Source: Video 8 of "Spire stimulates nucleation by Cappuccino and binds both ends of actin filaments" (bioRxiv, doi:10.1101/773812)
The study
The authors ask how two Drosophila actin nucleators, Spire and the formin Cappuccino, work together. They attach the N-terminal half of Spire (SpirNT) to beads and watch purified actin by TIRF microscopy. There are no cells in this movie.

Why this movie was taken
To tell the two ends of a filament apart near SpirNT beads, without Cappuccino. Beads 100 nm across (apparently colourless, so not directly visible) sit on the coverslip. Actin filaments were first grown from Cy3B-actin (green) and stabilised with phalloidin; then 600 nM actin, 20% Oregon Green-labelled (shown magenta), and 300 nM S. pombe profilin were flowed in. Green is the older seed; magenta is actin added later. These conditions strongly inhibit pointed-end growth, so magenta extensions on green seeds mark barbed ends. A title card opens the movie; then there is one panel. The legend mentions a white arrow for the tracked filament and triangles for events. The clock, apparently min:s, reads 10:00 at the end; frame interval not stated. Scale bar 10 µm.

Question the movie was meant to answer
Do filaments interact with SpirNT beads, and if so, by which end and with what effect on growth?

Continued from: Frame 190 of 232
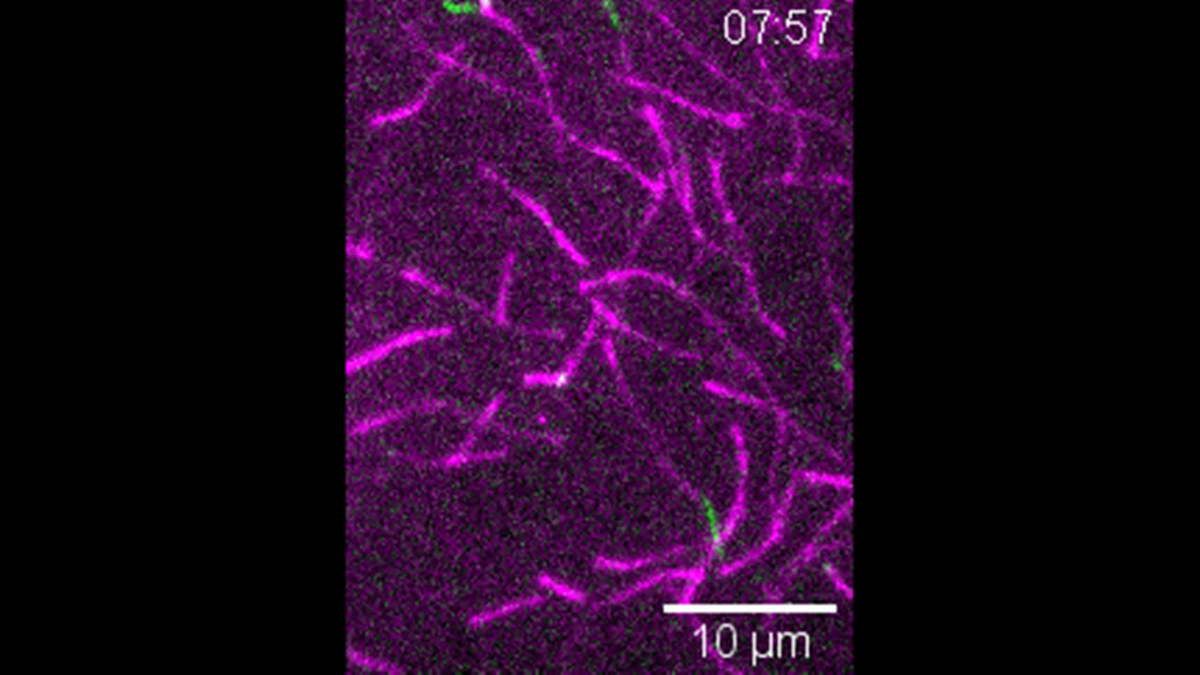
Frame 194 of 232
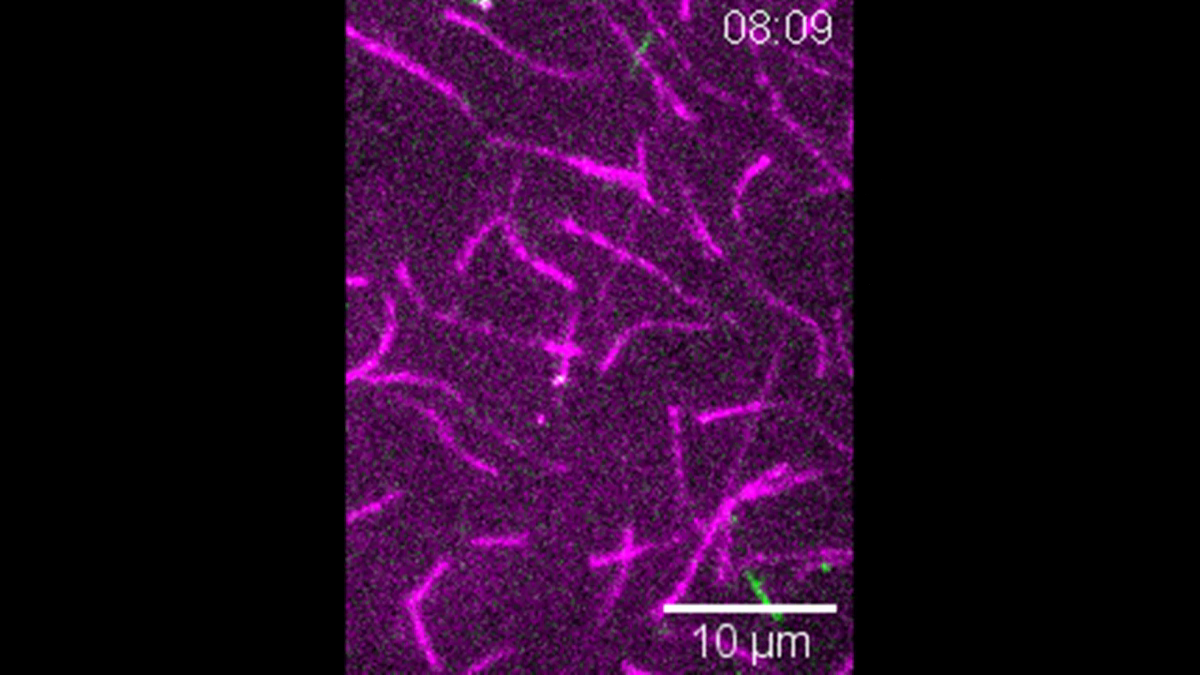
The bead is losing its short stub while it keeps the second filament, so the site releases individual filaments rather than all of them at once. After holding a fairly steady direction while it grew, the stub lies across the dual-labelled spot at 08:03 and points to the opposite side, about 2 µm long, at 08:06. By 08:09 it is no longer at the spot. Probably the WH2 domains lost their grip on its pointed end, but the moment of departure falls between exposures. The bright piece that crosses the second filament about 2 µm from the bead at 08:09 has a faint extension trailing away from it, so it is the end of a longer passing filament, not the freed stub.

The second filament keeps pivoting from the spot at about 4 µm, still with no clear growth.

The tracked seed drifts farther away. At 08:03 its Oregon Green segment is well exposed and measures about 12 µm, at least 2 µm more than while held, which supports resumed barbed-end growth; crossing filaments then hide it.

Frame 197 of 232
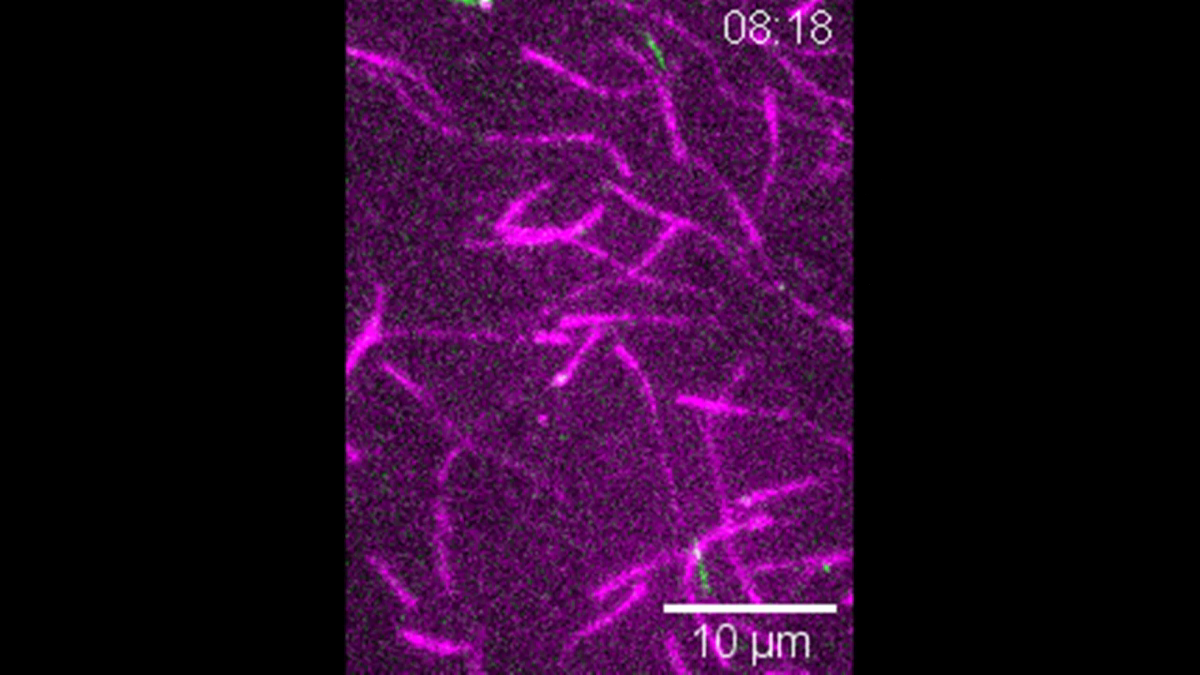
The bead still grips the second filament, and that filament still shows no net growth. One end stays on the dual-labelled spot while the rest swings through roughly 30–40°, and its length stays near 4 µm apart from 08:15, when an overlapping filament hides the tip. A free barbed end would have added more than 1.5 µm since about 06:42, so a stall at a SpirNT-held barbed end becomes more likely, although without a seed the polarity remains inferred.

A long filament with a bright end and a faint tail keeps crossing the second filament near the bead without being held. The stub has not reappeared at the spot, so its detachment was real.

The released Cy3B seed stays several µm away. At 08:15 a filament with a bright tip again leads to it and measures about 12 µm, in line with continued barbed-end growth at about 1 µm per minute since release, though crossings near the seed blur the join.

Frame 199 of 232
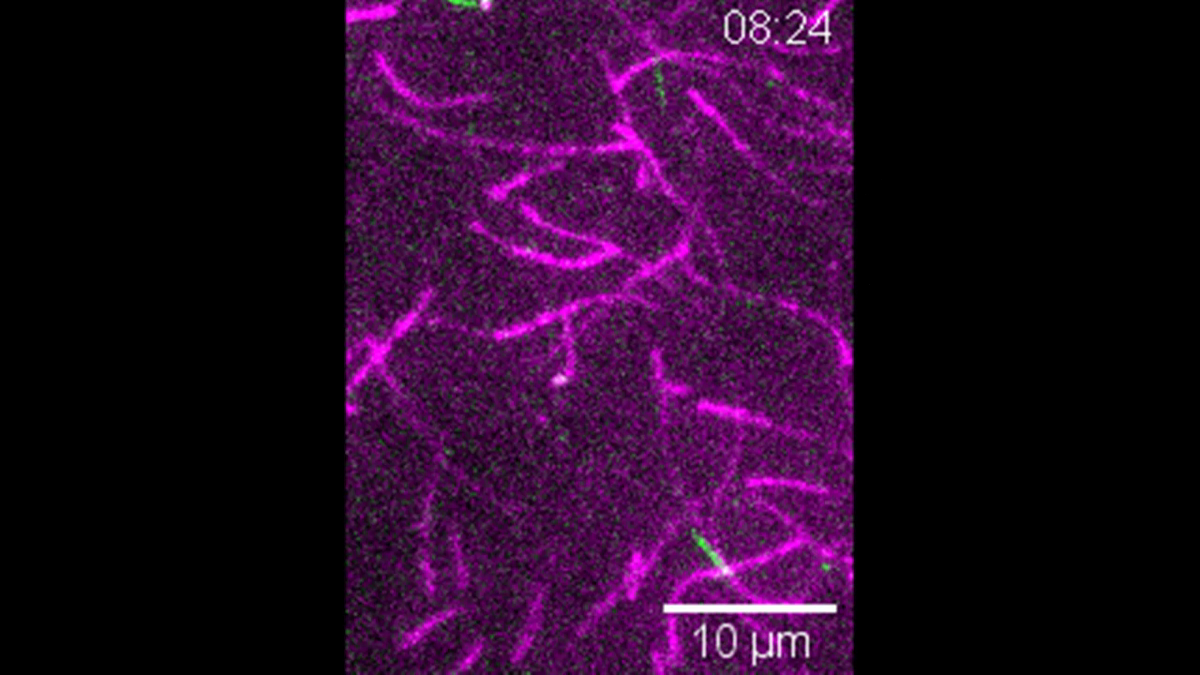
The bead still holds the second filament. One end stays at the dual-labelled spot while the rest swings through about 40°, so the WH2 contact (or whatever holds it) works like a flexible tether.

These seconds cannot test its stall. The filament is visible for about 3.6–3.9 µm, but its far part runs into crossing filaments throughout. At 08:21 a faint curved strand beyond the crossing even lines up with it. Free growth would add just 0.1 µm in these 6 s anyway.

By 08:24 its base meets the side of the spot with a slight kink, which could be bending or the start of release.

The tracked seed, now lying flat and about 3 µm long, stays away from the bead. At 08:21 its Oregon Green segment can be followed for about 11.4 µm from a bright outer end to the seed, well beyond the 9 µm it had while held, so renewed barbed-end growth holds up. The other free Cy3B seed, nearer the upper edge, is a separate one that came in from outside the field after the release.

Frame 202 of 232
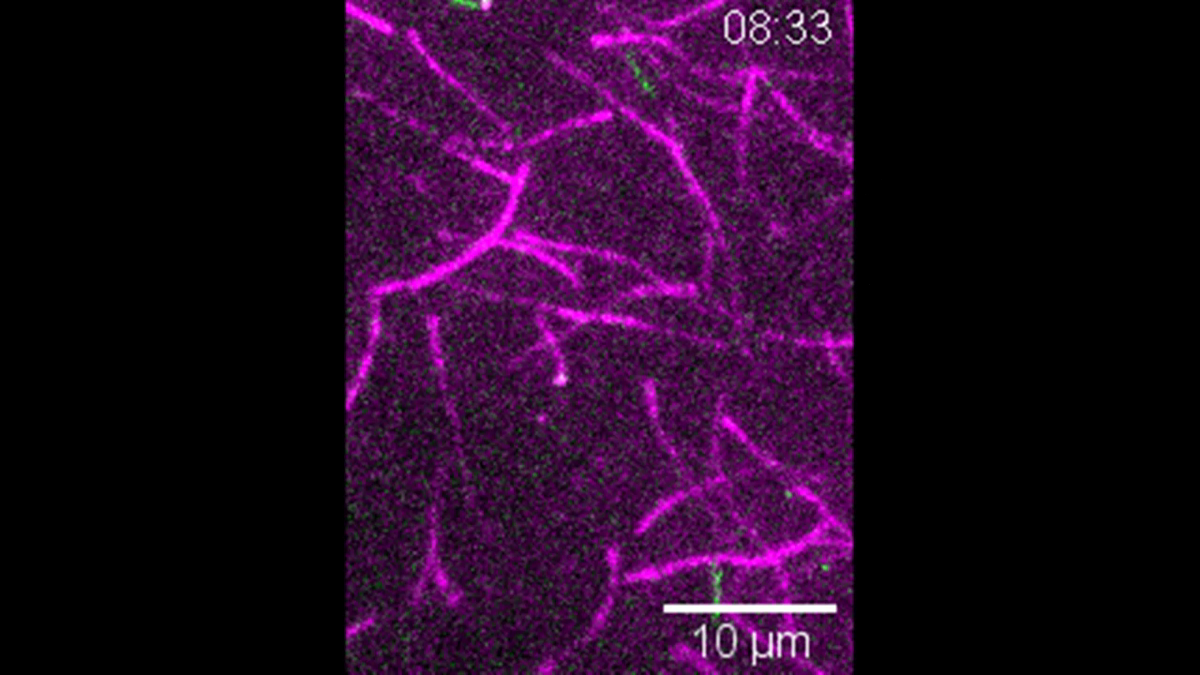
The bead keeps its grip on the second filament, and the kinked base at 08:24 was bending, not the start of release. By 08:27 the filament rises straight from the dual-labelled spot, and by 08:33 it leans the other way, a swing of about 20–25° around a fixed base. That fits a flexible SpirNT tether on an otherwise mobile filament, although an actin aggregate could do the same.

At 08:33 the filament's far part lies near the end of a crossing filament, and no continuation beyond is clear. Its visible length is about 3.6–3.9 µm, which modestly favours a real end near 4 µm and a stall since 06:42. The held end still has no seed to identify it.

The released filament carries a distinctly brighter outer part, a few µm long, on a fainter stretch leading down to its Cy3B seed at 08:30–08:33, about 12 µm in all. Actin added recently has bleached less, so the bright end fits renewed growth after release.

The Y-shaped junctions elsewhere are probably crossings, since no branching factor was added. One bright arc appears to gain several µm within seconds, far too fast for polymerisation, so filaments are probably overlapping or settling into the TIRF field.

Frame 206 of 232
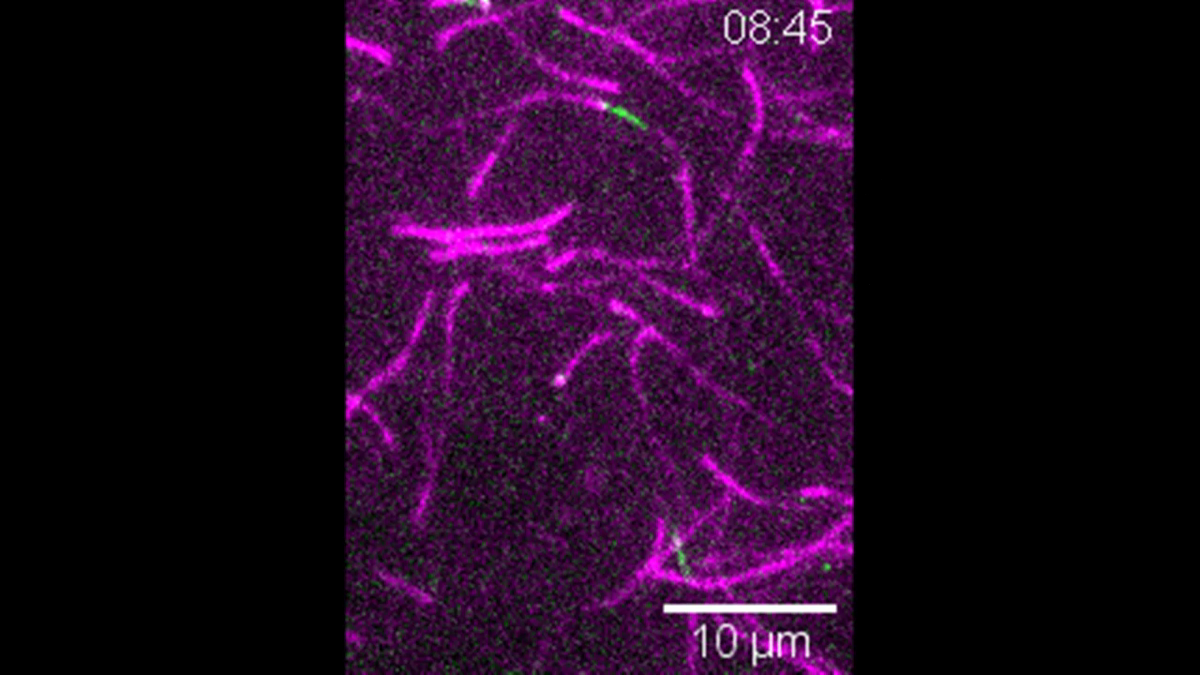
The bead still tethers the second filament, and its apparent stall is now better supported. The filament's base stays at the dual-labelled spot while the rest swings through roughly 65–70°, ending at 08:45 with a gentle curve and its far tip apparently clear of other filaments. It measures about 4 µm, so the tip that crossings hid earlier is probably a real end. A free barbed end should have added about 2 µm since 06:42. Its far end is also no brighter than the rest, unlike ends that are adding fresh actin. Both favour SpirNT capping a barbed end, but without a seed the held end remains inferred.

The tracked filament, by contrast, keeps its regained length. Its Oregon Green segment runs from a bright tip near the bead down to the released Cy3B seed and measures about 11–12.5 µm at 08:36–08:42, against about 9 µm while held. The same barbed end thus grew before capture, stalled on the bead and grew again once free.

The upper Cy3B seed is a different one, so the Oregon Green strands beside it say nothing about release. The earlier Y-shaped junctions have rearranged into separate, partly parallel filaments, supporting crossings rather than branches.

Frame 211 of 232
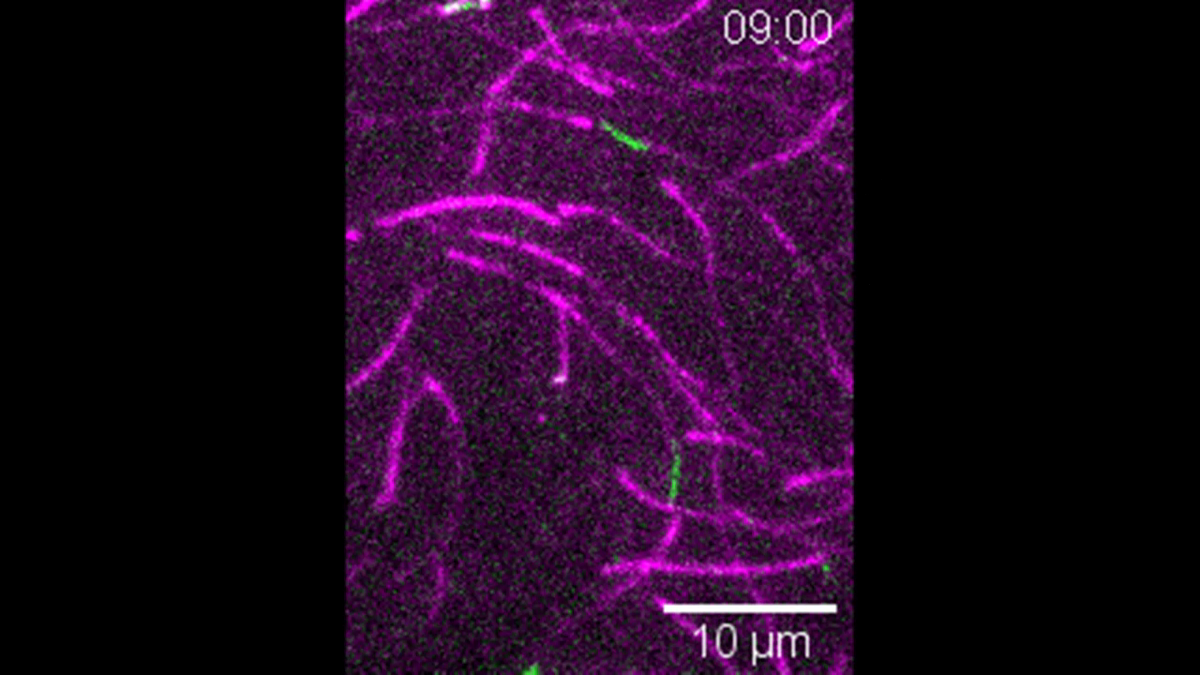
The bead still tethers the second filament, more than two minutes after it appeared to bind, so this contact has outlasted the tracked filament's 80–90 s capture. Its base stays at the dual-labelled spot while the rest swings through roughly 50–60° and bends near the base at 08:57, as a flexible SpirNT link would allow. About 4 µm is traceable, but from 08:48 the far part meets a crossing filament, so these times add little support for stalling, and the held end remains unidentified.

The crossing filament is the tracked one. From its bright tip it trails as a fainter strand, about 12 µm long at 08:51–08:54, down to the released Cy3B seed. Its regrown barbed end has therefore drifted back within a few µm of the bead, but it slides past the tethered filament and is not held.

The upper Cy3B seed, a separate one, keeps an Oregon Green strand at one end that can be followed for about 15 µm, supporting a real junction there.

The bright filaments nearby touch, enclose a loop at 08:57 and separate by 09:00, which favours transient crossings over stable bundles, as expected without an added crosslinker.

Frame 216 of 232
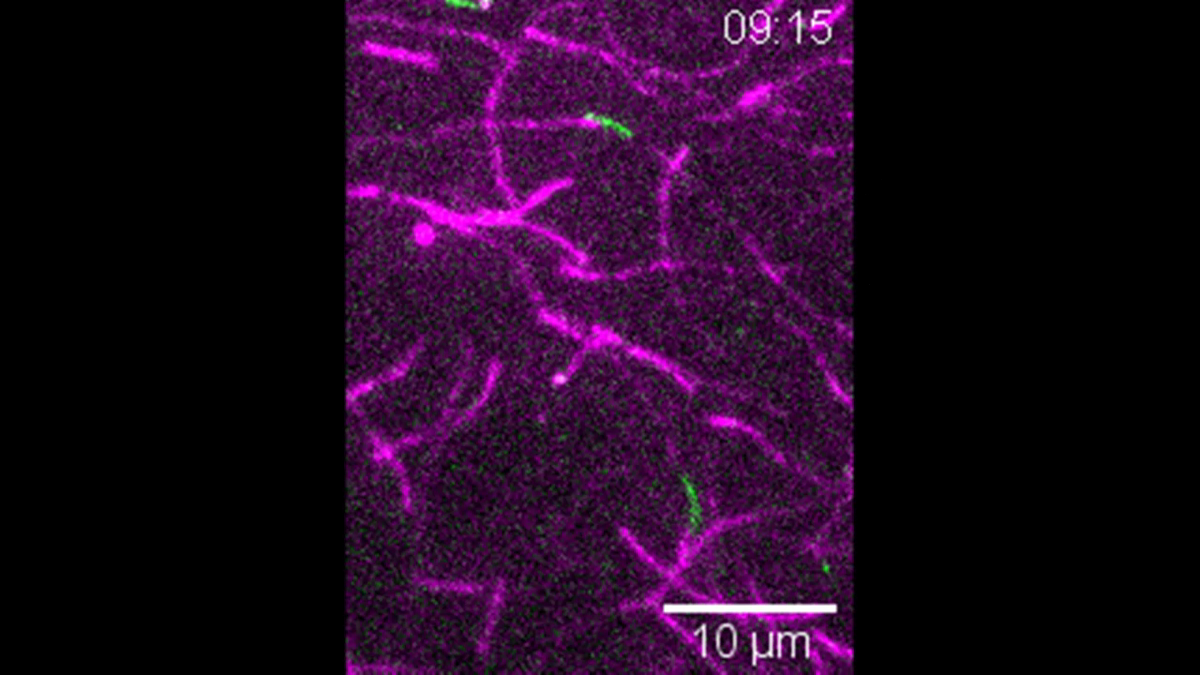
The bead still tethers the second filament, and its stall is now better supported. Its base stays at the dual-labelled spot while the rest swings through roughly 100°, leaning one way at 09:06 and lying almost flat on the other side by 09:12, so the link resists detachment but hardly limits rotation. At 09:12 the far tip looks clear of other filaments and the length is still about 4 µm, where a free barbed end would have added 2.5 µm or more since 06:42. SpirNT probably caps a barbed end here, though no seed confirms the polarity.

The tracked filament stays nearby. Its bright barbed-end tip lies within a few µm of the bead, and at 09:09–09:12 a faint strand joins it to the released Cy3B seed, yet the tip keeps shifting and is not recaptured. Nearness alone evidently does not ensure capture; the end may have to meet free WH2 domains in the right orientation.

The upper Cy3B seed keeps its Oregon Green strand at the same end, whereas the strand aligned with its other end fades or separates, which favours overlap over annealing there.

The round Oregon Green body that appears by 09:12 is probably a drifting actin aggregate.

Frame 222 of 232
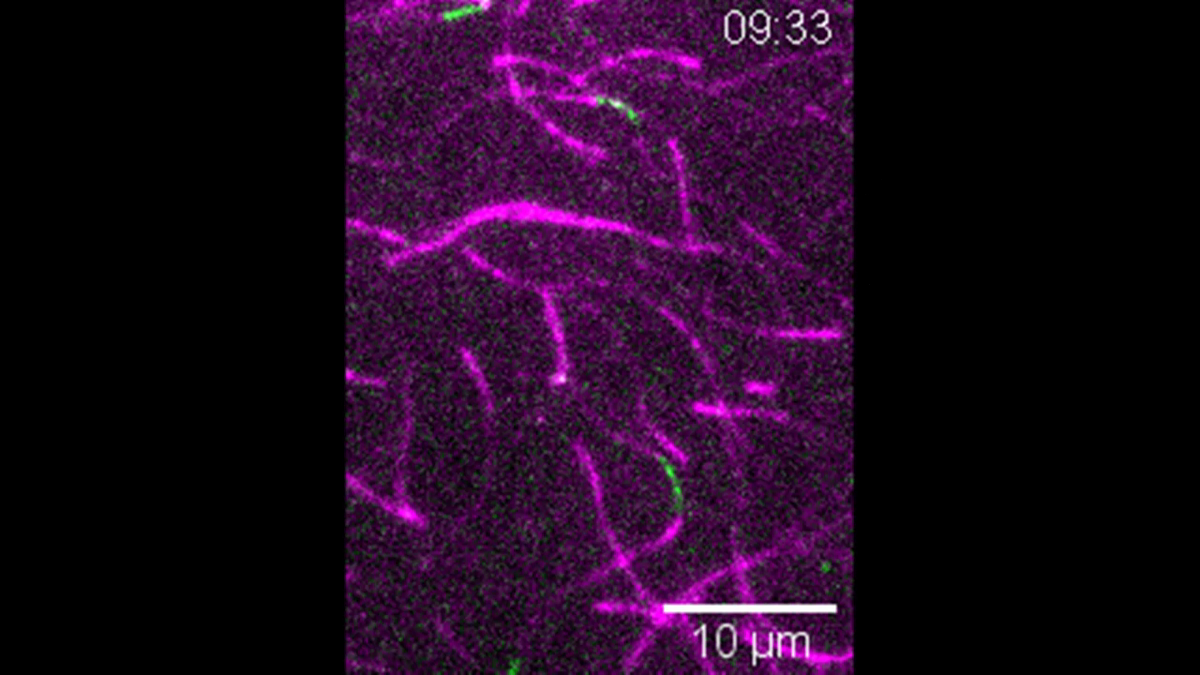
The released filament's barbed end passes the bead again without being recaptured, while the bead keeps its hold on the second filament. The long filament with a bright end and a faint tail that crosses the tethered one from 09:18 can be traced back to the released Cy3B seed, so it is the tracked filament. Its Oregon Green segment measures about 12 µm at 09:24, some 3 µm more than while held, which fits growth at about 1 µm per minute after release. By 09:27–09:33 its side lies close to or across the dual-labelled spot and its tip reaches a few µm beyond, so a filament's side is apparently not enough for SpirNT to stop its end.

That overlap explains why the tethered filament looks sharply kinked at 09:24–09:27 and why about 5.2 µm seems to run straight from the spot at 09:30–09:33, against 4 µm at 09:12. Free growth would add only about 0.3 µm in that time, so this interval cannot test the stall.

The bright filaments nearby stay side by side, and by 09:33 their forked ends have merged into one thick, tapered arc. This makes a loose bundle more plausible. Crowding agents, common in TIRF buffers, can bundle actin without a crosslinker, though none is listed here.

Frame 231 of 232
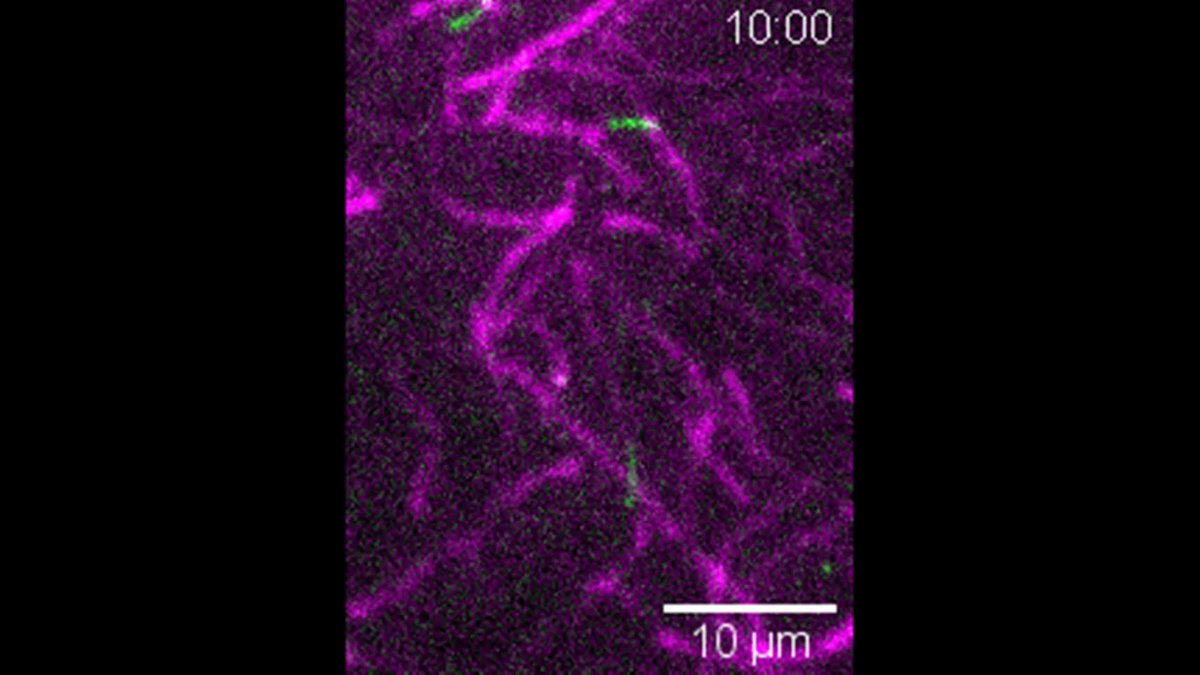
The bead still holds one end of a filament as recording ends. A strand stays attached to the dual-labelled spot, about 4.5 µm at 09:36 and 09:48, bent at 09:51 and too obscured to measure afterwards. That fits a slow or stalled end better than free growth, but its polarity is still unmarked and replacement is possible.

At the upper edge, the Cy3B seed still ends at its dual-labelled spot, with a bare free end. If it is the same seed as in the earlier notes, this agrees with prolonged barbed-end capture and stalling.

The thick arc splits by 09:36 and rearranges into a star-like crossing by 09:54, so any bundling is weak and reversible.

The released Cy3B seed remains in view a few µm from the bead, but crossing filaments and blur at 10:00 prevent a final length for its segment. The tracked filament remains the clearest case: its barbed end grew while free, stalled while held for 80–90 s, and regained growth after release.

